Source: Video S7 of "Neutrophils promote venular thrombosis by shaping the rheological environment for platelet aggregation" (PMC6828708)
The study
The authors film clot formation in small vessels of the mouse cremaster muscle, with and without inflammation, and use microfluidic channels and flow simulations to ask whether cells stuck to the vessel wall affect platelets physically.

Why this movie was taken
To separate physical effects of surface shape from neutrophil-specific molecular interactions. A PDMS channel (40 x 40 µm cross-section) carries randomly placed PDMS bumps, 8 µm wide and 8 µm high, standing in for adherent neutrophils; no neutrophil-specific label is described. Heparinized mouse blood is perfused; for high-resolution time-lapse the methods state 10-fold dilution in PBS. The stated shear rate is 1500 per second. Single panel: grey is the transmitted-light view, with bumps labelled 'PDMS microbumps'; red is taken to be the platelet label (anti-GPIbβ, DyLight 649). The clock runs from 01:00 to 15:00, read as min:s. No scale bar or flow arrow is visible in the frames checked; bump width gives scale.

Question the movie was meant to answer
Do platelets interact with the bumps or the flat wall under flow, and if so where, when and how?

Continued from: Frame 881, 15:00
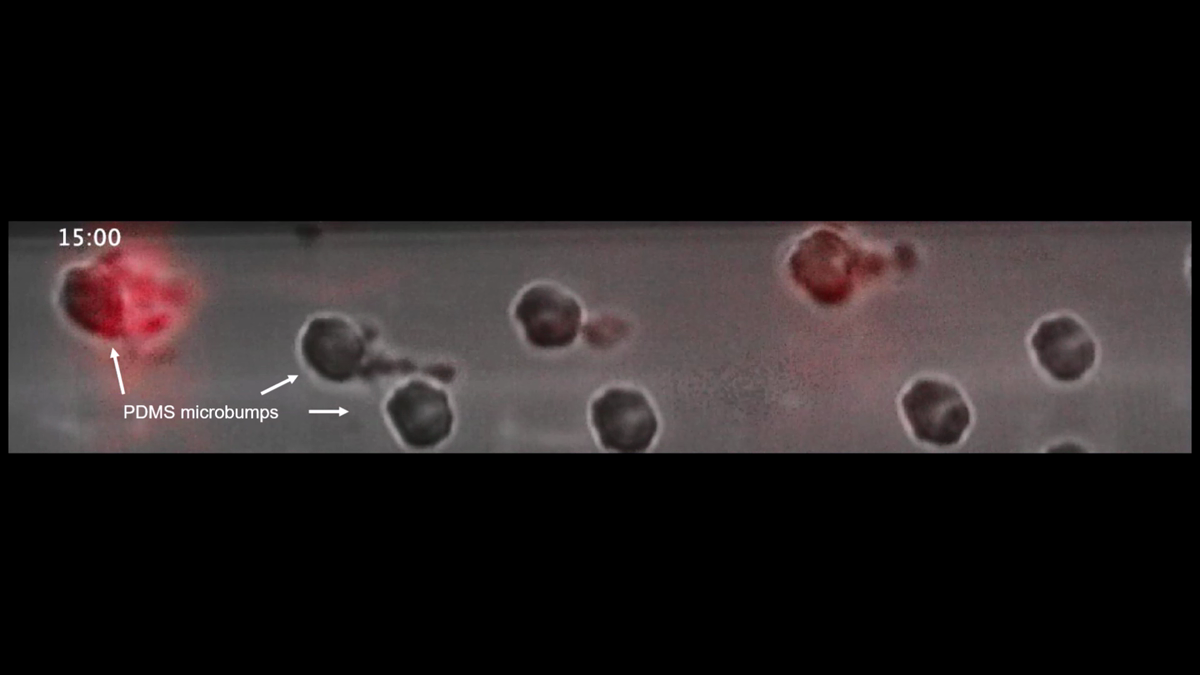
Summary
Platelets in flowing blood were captured on neutrophil-sized bumps, then dragged downstream while remaining tethered, building unstable tails in the lees. No discrete deposit was visible at 01:00. The first lasting patches appeared at 02:57–03:14 on two bumps, and the larger one still held at 04:34 without obvious recruitment. From 05:43 tails grew, and all pointed the same way. Clumps crept at about 0.1–0.3 µm/s, far slower than free platelets should move, so they were restrained. Newcomers settled on earlier clumps from about 10:00, but losses continued: a long tail broke at 07:51–07:57, the free-standing clumps vanished at 11:09 and a newly filled lee emptied by 11:34. By 15:00 the first bump's lee was largely filled and three other bumps carried smaller tails.

Label typically jumped within one image and then decayed smoothly, most often with a time constant of about 80–120 s on different bumps. The middle tail lost about four-fifths of its label between 11:46 and 14:52 without shrinking. Bleaching therefore explains much of the fading, and brightness marks recent arrival more than platelet number.

Slow lee flow probably prolongs contact, letting GPIb bind adsorbed von Willebrand factor before αIIbβ3 secures platelets to the surface and to each other. In other systems, membrane tethers prolong such adhesion and slower flow beyond a constriction favours αIIbβ3 engagement (PMC6763557). This label reports only platelet presence, not these molecular steps.

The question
The movie answers this partly. Where and when are fairly clear: platelets accumulate on bumps from about 03:00 and mainly in the lees from 05:43 (compare 01:00, 04:34, 09:00, 11:37 and 15:00). They also land on upstream faces (side-wall bump, 10:52; farthest bump, 14:23), but those patches soon move or vanish, so the lee matters mainly for retention. Capture on the flat wall is rare, although free-standing clumps and a side-wall deposit (09:00) show it is possible, and fleeting contacts could be missed between images about 3 s apart. Shape can therefore localise retention without neutrophil ligands, though four of the eight complete bumps end without lasting deposits. How is less clear: flow direction is inferred, and neither velocities nor adhesive proteins are shown. There is no neutrophil comparison, so specific adhesion could still add to capture.

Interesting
1. Clumps sometimes moved back upstream, by 1–2 µm by 09:00 and about 1 µm by 10:40. Stretched membrane or von Willebrand factor tethers may recoil when drag falls. Confidence is moderate. Stepped flow with labelled von Willebrand factor and membrane would test this, as would blocking GPIb's A1-domain binding.

2. Large deposits often appeared within a single image (03:14, 05:43, 11:20), sometimes on two bumps at once (11:26, 12:06), suggesting that bumps catch aggregates formed or shed upstream. Confidence is moderate, because rapid recruitment could look similar. Faster imaging upstream and filtering aggregates at the inlet would distinguish them.

3. The three complete bumps farthest from the visible side wall stayed free of lasting deposits, as did the farthest downstream bump. Platelet supply, local shear, adsorbed protein or shadowing by upstream bumps could differ across the channel. Confidence is low with eight bumps. Reversing flow, rearranging bumps and mapping adsorbed von Willebrand factor and fibrinogen would test these.

